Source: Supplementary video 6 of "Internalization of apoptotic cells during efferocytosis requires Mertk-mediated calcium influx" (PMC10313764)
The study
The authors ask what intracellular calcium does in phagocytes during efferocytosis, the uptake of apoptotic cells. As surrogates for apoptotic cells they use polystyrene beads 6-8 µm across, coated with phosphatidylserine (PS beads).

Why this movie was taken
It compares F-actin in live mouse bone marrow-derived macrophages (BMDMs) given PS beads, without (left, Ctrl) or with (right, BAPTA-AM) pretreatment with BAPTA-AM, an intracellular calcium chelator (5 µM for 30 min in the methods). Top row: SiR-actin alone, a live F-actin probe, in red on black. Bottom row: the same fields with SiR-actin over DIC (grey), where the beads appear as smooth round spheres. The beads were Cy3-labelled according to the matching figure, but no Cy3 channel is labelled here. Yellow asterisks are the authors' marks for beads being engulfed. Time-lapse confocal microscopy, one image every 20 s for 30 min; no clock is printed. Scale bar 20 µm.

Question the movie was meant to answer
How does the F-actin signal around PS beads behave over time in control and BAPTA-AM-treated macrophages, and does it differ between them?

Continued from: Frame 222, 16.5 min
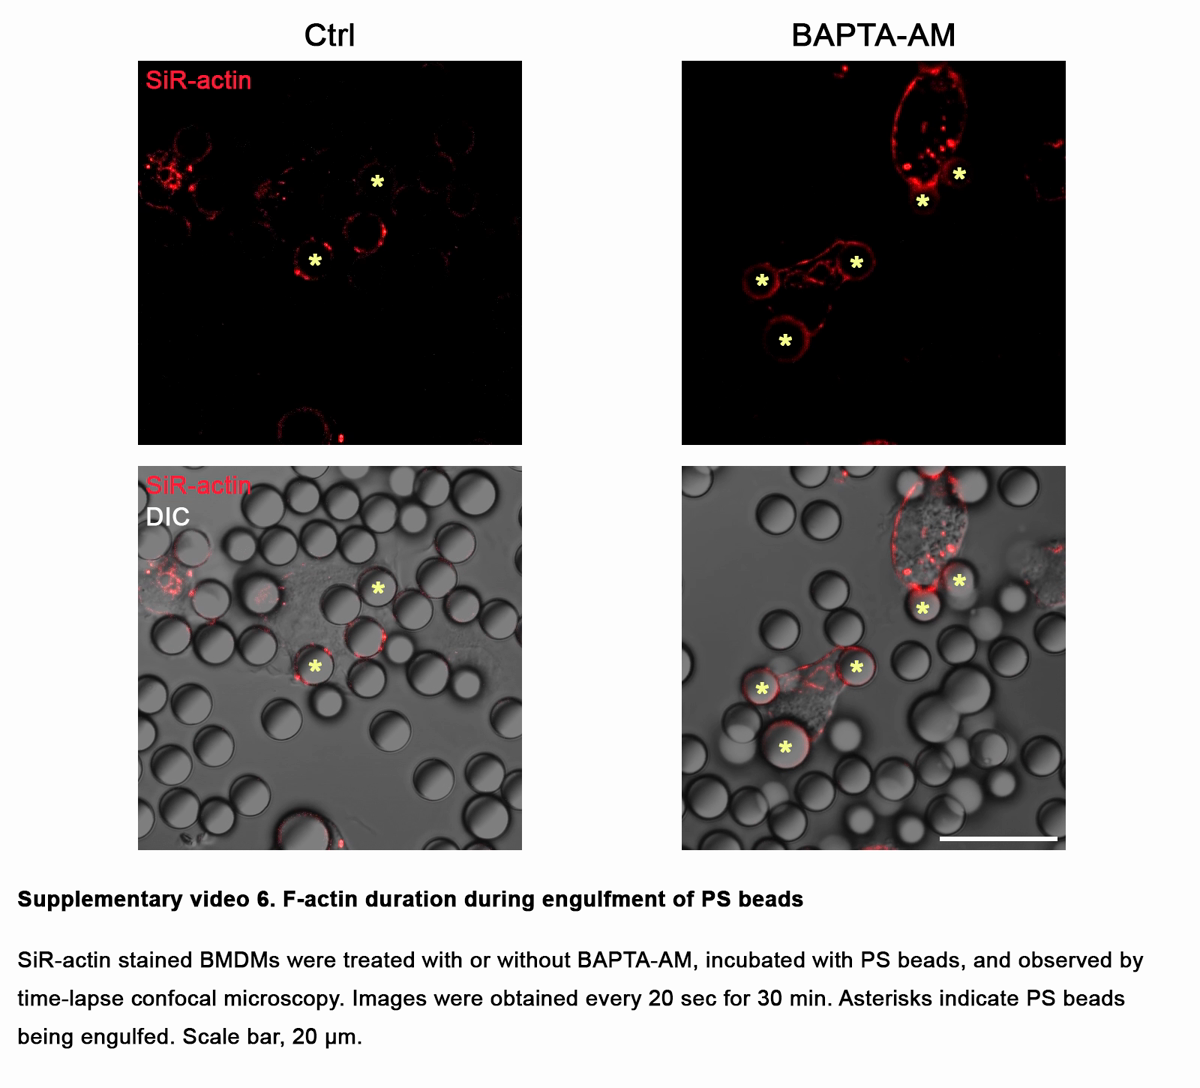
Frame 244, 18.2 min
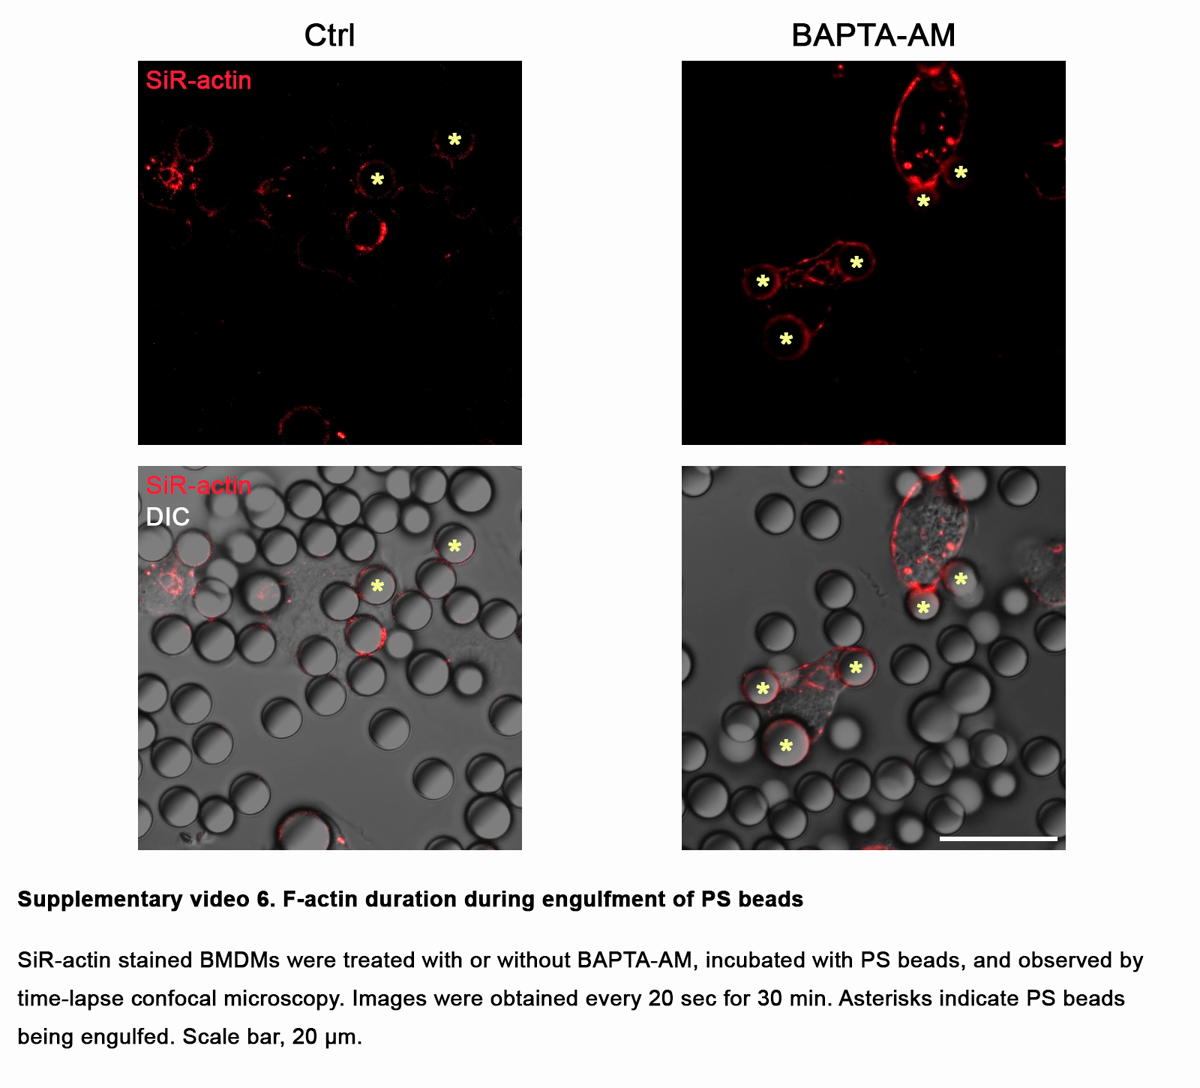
The control macrophage completes disassembly of its fourth cup, supporting the earlier reading that its broken ring was losing filaments. The remaining clumps shrink to a small spot by 17.4 min, almost nothing remains by 17.7 min, and the mark is gone by 17.9 min. The mark lasted nearly 6 min because the cup began as a slow, weak arc; its bright phase, above half its peak, took only about 2.4 min, not far from the first three cups. Another bead, farther along the cell's upper side, is newly marked with a faint rim. The third bead regains a thin rim, so its actin loss was not final; renewed assembly or a small focus change could explain this. The second bead's second wave continues as a bright crescent, by now as bright as its first ring.

The BAPTA-AM-treated elongated cell keeps rims on all three beads, about 14.5 and 11.5 min after marking for the end and flank beads. Actin has begun to reach the flank bead's far side, which was almost bare at 11.1 min, so this cup is still extending. The upper cell holds dense contact actin that has not advanced. Slow cup progress is therefore visible in one cell, and any slowing of disassembly is an addition to it.

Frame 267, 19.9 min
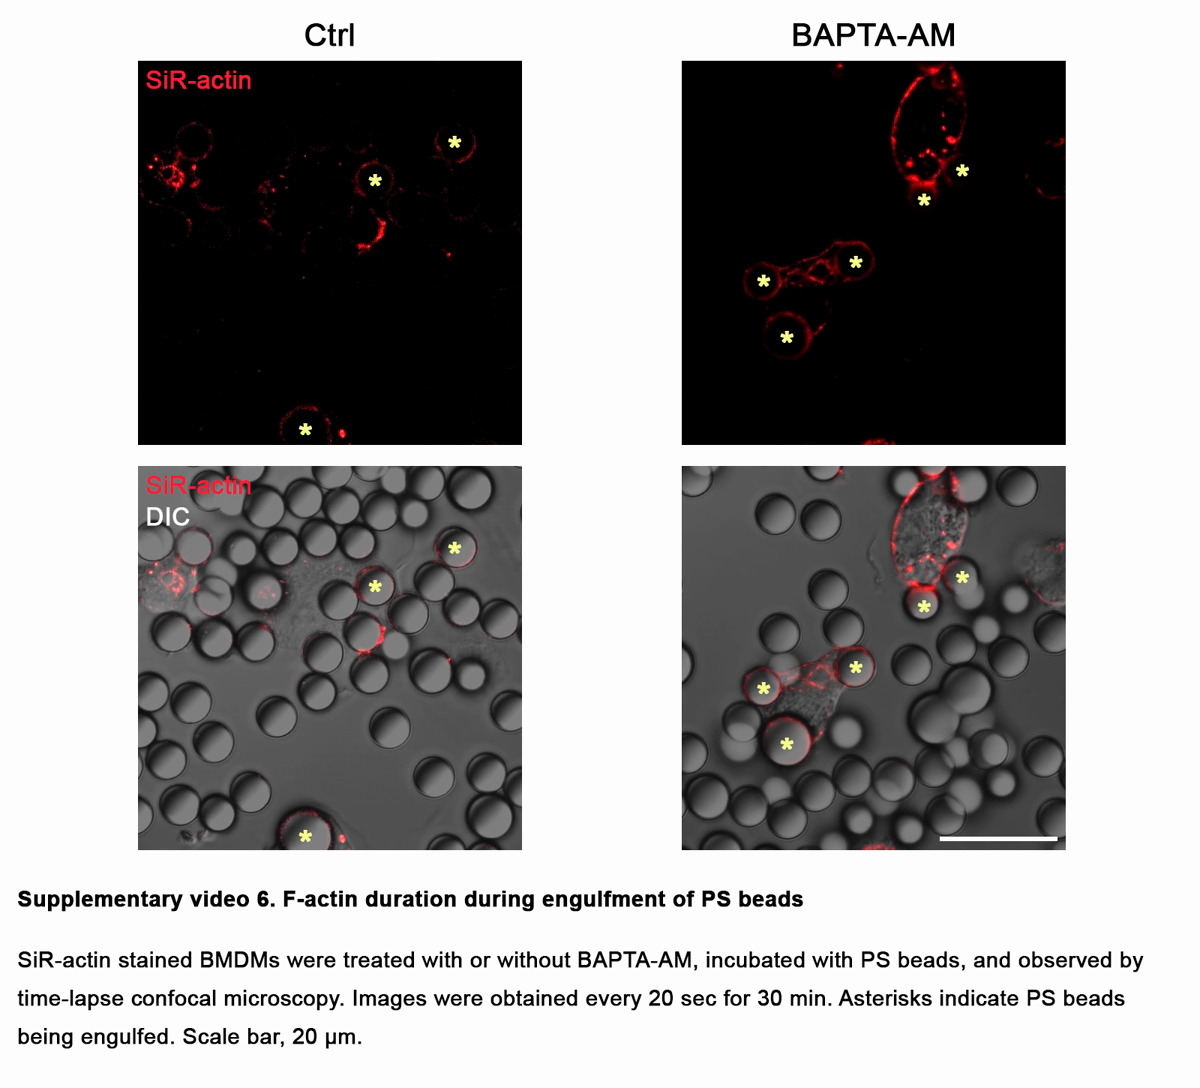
The control macrophage is remodelling the second wave of actin on its second bead. The thin F-actin rim on one side is largely lost while the bright crescent on the other persists and narrows to a compact band, so filaments probably disassemble locally rather than all at once. The third and fifth marked beads keep only faint rims, with no strong new cup assembly. The fourth bead, now bare, has moved about 3 µm toward the cell body since 13 min, as an internalised bead would. At the lower edge, the large bead is newly marked by 19.3 min although actin has accompanied it since about 3.4 min. Marks can therefore lag recruitment in controls too, and a control cell can hold bead-associated actin for many minutes, so the contrast with BAPTA-AM is one of tendency.

The BAPTA-AM-treated elongated cell retains all three rims, about 16 and 13 min after marking for the end and flank beads, while slowly gathering its beads in: the end and flank beads' centres have closed from about 18.5 to 16 µm apart since 3.7 min, and actin is building in the cell between them. The upper cell keeps dense actin at its narrow bead contact. That contact has not visibly advanced around the bead, so at this site stalled engulfment is at least as plausible as slow disassembly.

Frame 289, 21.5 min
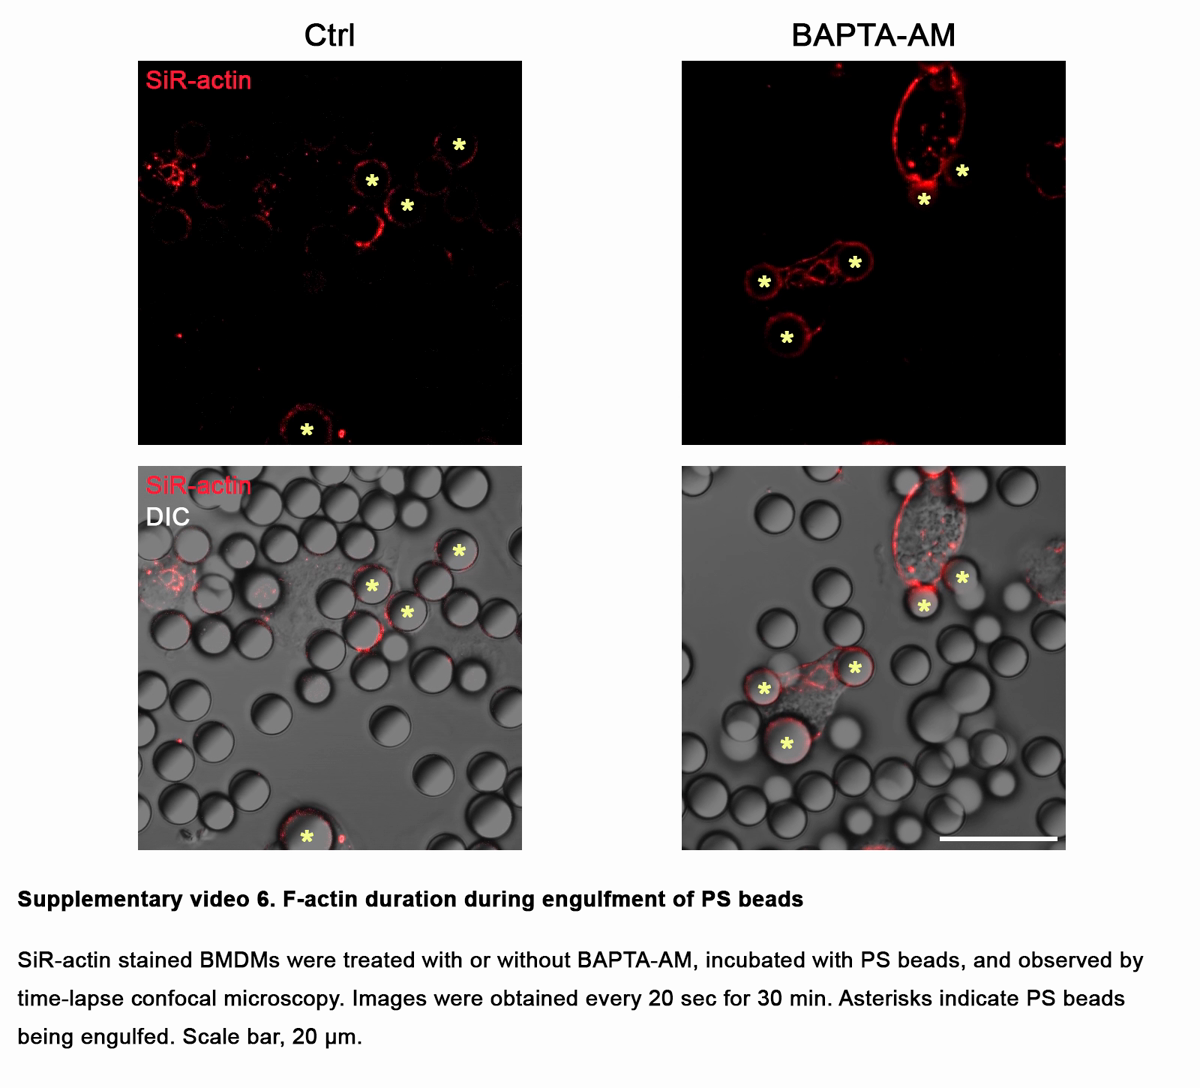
The control macrophage is starting on another bead while most earlier sites quieten. By 21.5 min the authors mark a bead lying beside the second one, and a short F-actin arc lies along its cell-facing side. The crescent on the second bead was already bright by 18 min, before this arc appeared, so it is mostly the second bead's own renewed actin; near the contact, one optical plane cannot separate the two membranes. The third and fifth beads keep only thin, patchy rims, and the large lower bead keeps its rim, so control actin is not cleared everywhere.

The BAPTA-AM-treated elongated macrophage keeps rims on all three beads, now about 18 and 15 min after marking for the end and flank beads, and the end bead's rim brightens most on the side facing the cell. Its upper neighbour holds dense actin at the same narrow contact, although some clumps just inside the cell have thinned. Actin there can therefore still remodel with calcium buffered, while bead-associated actin persists.

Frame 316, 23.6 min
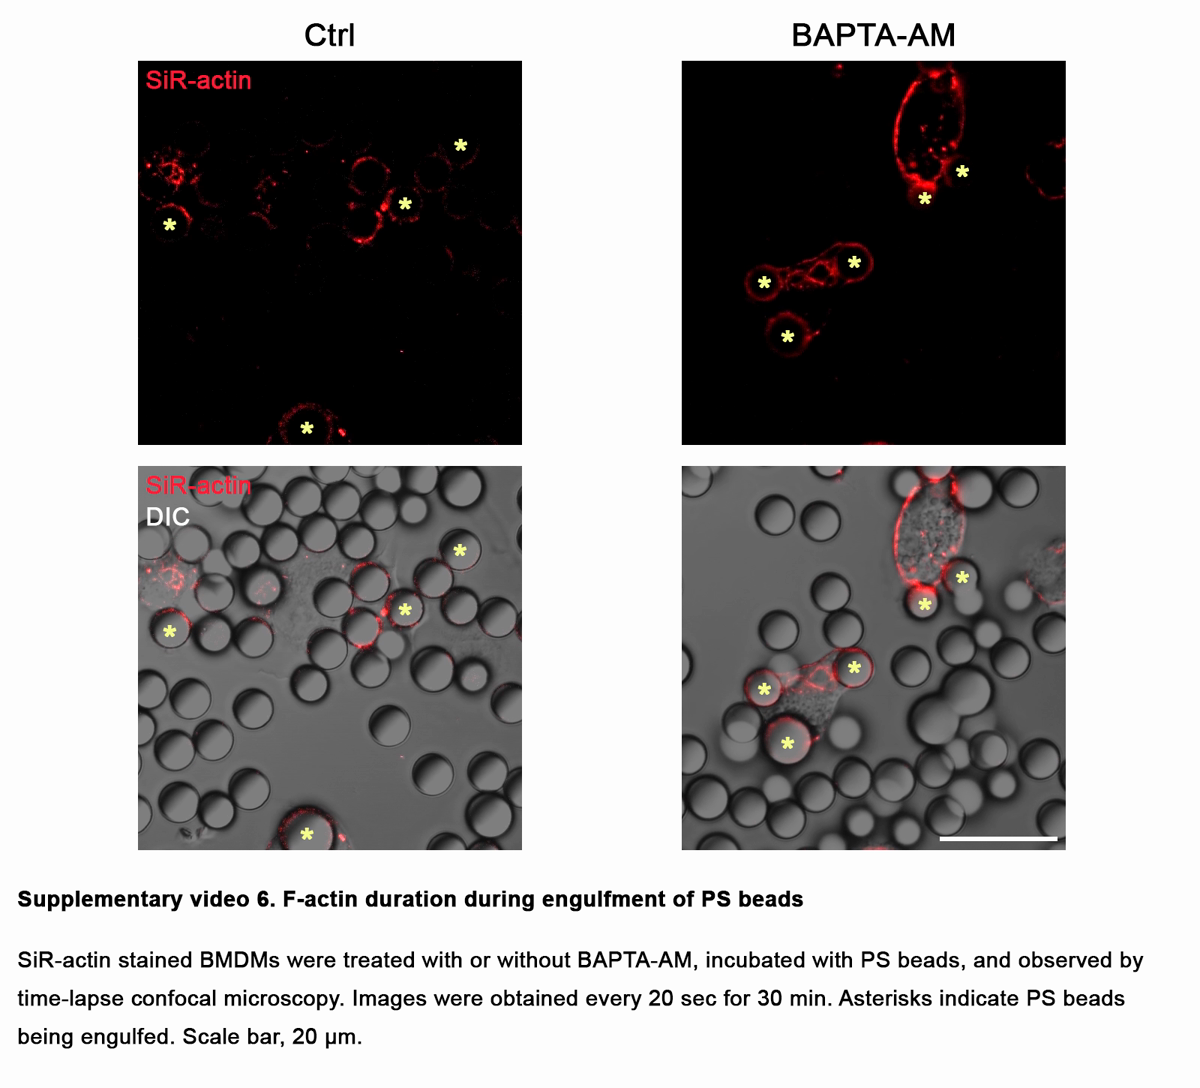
The control field is recruiting actin at a second macrophage. The neighbouring cell, whose clusters had stayed stable, now builds an F-actin arc on the cell-facing side of an adjacent bead, marked by 22.6 min and previously outlined only faintly, so the early-cup response is not peculiar to the central cell. In that central cell, bright clumps gather where the bead marked at 21.5 min meets the second bead, which supports local assembly there, although the two membranes still cannot be separated.

The third bead loses its mark by 22.6 min, after more than 11 min, yet a thin, patchy rim remains. The end of a mark therefore does not prove actin clearance, and some control beads stay outlined for long periods. The fifth bead's rim fades further.

In the BAPTA-AM field, the end and flank beads keep rims about 20 and 17 min after marking, and actin now runs around the whole end bead, including the far side that lagged for most of the movie. Such a slow approach to a full ring favours delayed cup extension at this bead. The upper cell's dense contact still has not advanced, so engulfment there may be stalled.

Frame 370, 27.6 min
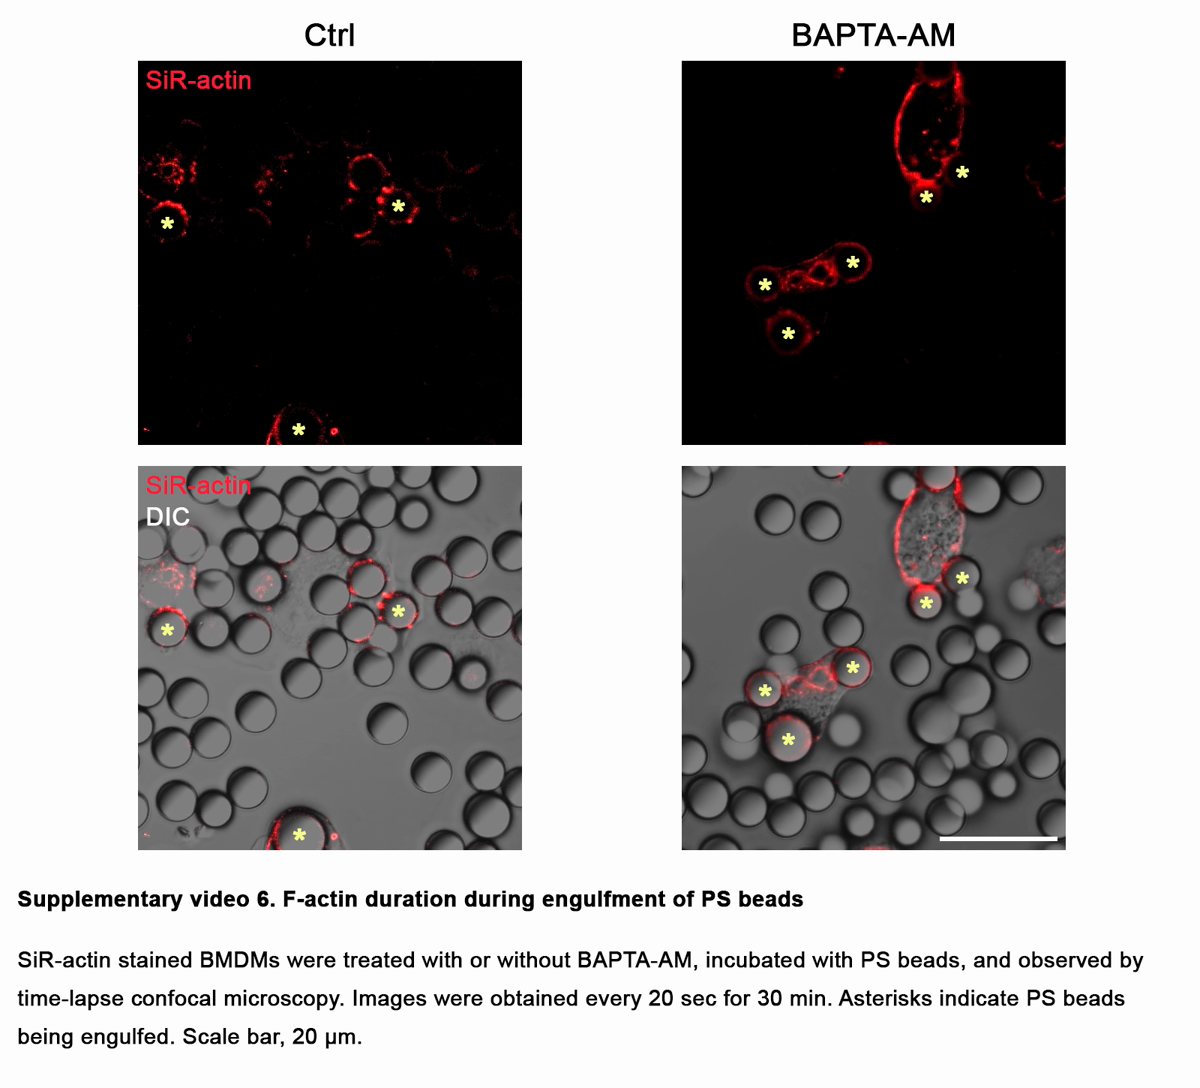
The control macrophage is losing the second bead's renewed actin while it builds a new cup beside it. The crescent on the second bead holds to about 26.3 min, then breaks up, some 15 min after actin began to return. Meanwhile bright clumps spread from the shared contact to the far side of its marked neighbour, forming a patchy ring by 27.6 min. This separates the two signals: the crescent belonged at least partly to the second bead, while the new cup was assembling its own actin. The third bead, just above and no longer marked, also brightens into a clumpy, nearly complete ring from about 26.9 min, probably renewed assembly. The fifth bead loses its mark by 24.9 min with little actin left.

The neighbouring control cell thickens its arc and extends it around its bead's near half. At the lower edge, actin thins over the large bead's top but builds along one flank, so this long-lived signal is being remodelled.

The BAPTA-AM-treated elongated cell keeps all three rims, about 24 and 21 min after marking for the end and flank beads, and a dense actin network now fills the shortened region between those two. A calcium-buffered cell at the field edge shows no such rise, so this is local build-up rather than a brighter probe. The upper cell's dense contact still has not advanced.

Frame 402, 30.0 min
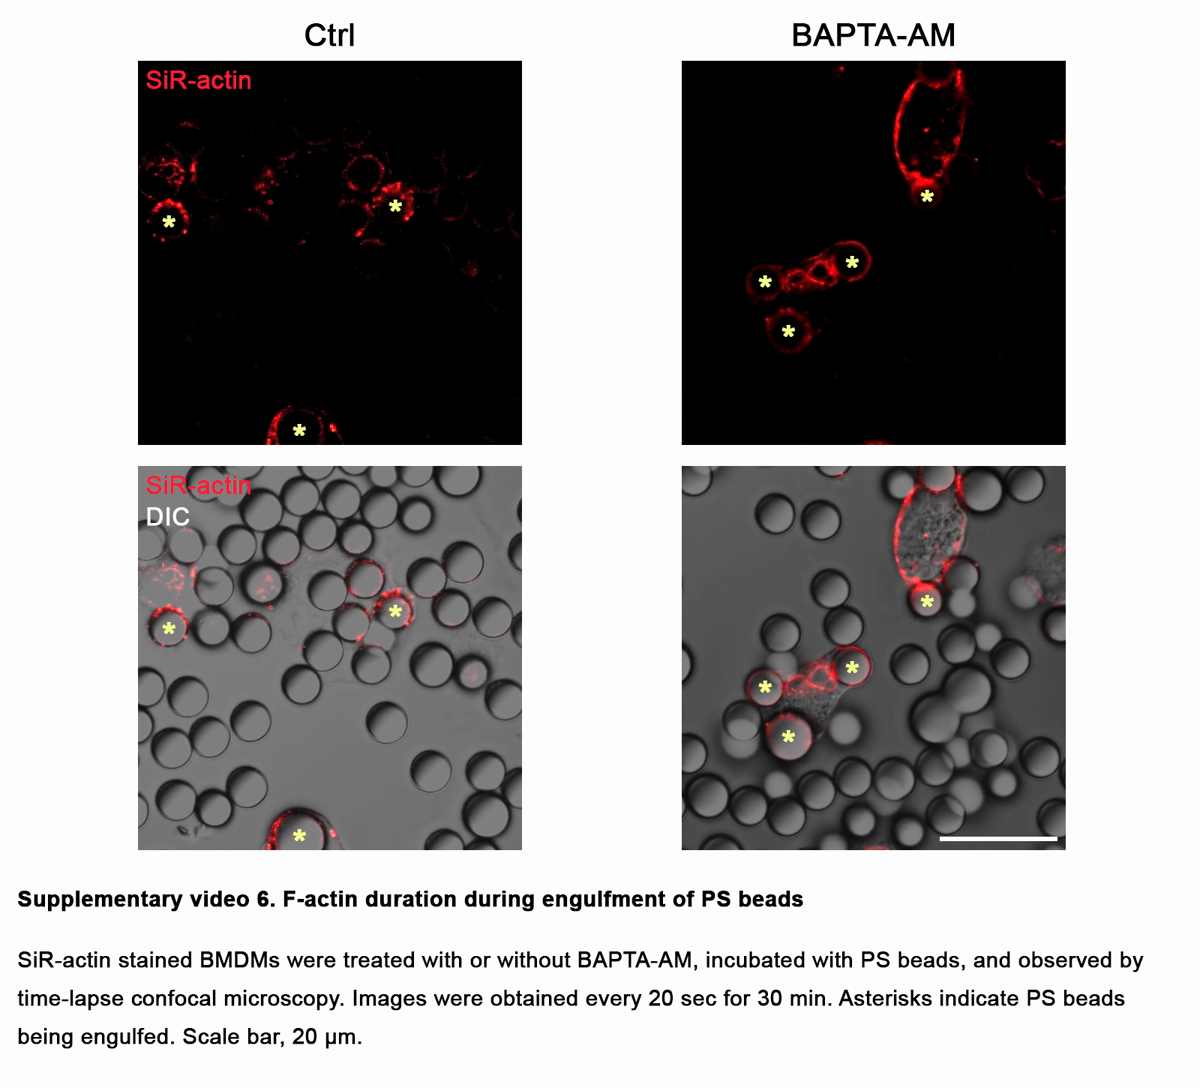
The neighbouring control macrophage is extending its cup. Its F-actin arc advances from the near half into a beaded, almost complete ring by 30.0 min, over 7 min after marking. The central cell's newest cup turns from a patchy ring into a crown of clumps, densest on the upper side, so its actin is still remodelling about 8.5 min after marking. The third bead, unmarked since 22.6 min, ends with an almost complete ring as bright as its first cup, a second wave like the second bead's. These late control signals last longer than the first cups, whose bright phase took about 2 min.

With BAPTA-AM, the elongated cell ends with rims on all three beads, about 26 and 23.5 min after marking for the end and flank beads, and the end bead's ring is at its brightest. The upper cell's second bead loses its mark at 30.0 min, but it only carried faint, patchy actin and still sits at the cell edge, so this does not show completed uptake.

Overall, calcium buffering spares actin recruitment and goes with one long, unbroken wave of cup actin, whereas control beads often lose and sometimes regain it. Slow cup extension is visible; slowed disassembly is plausible but not shown. Few cells and variable controls limit the conclusion.

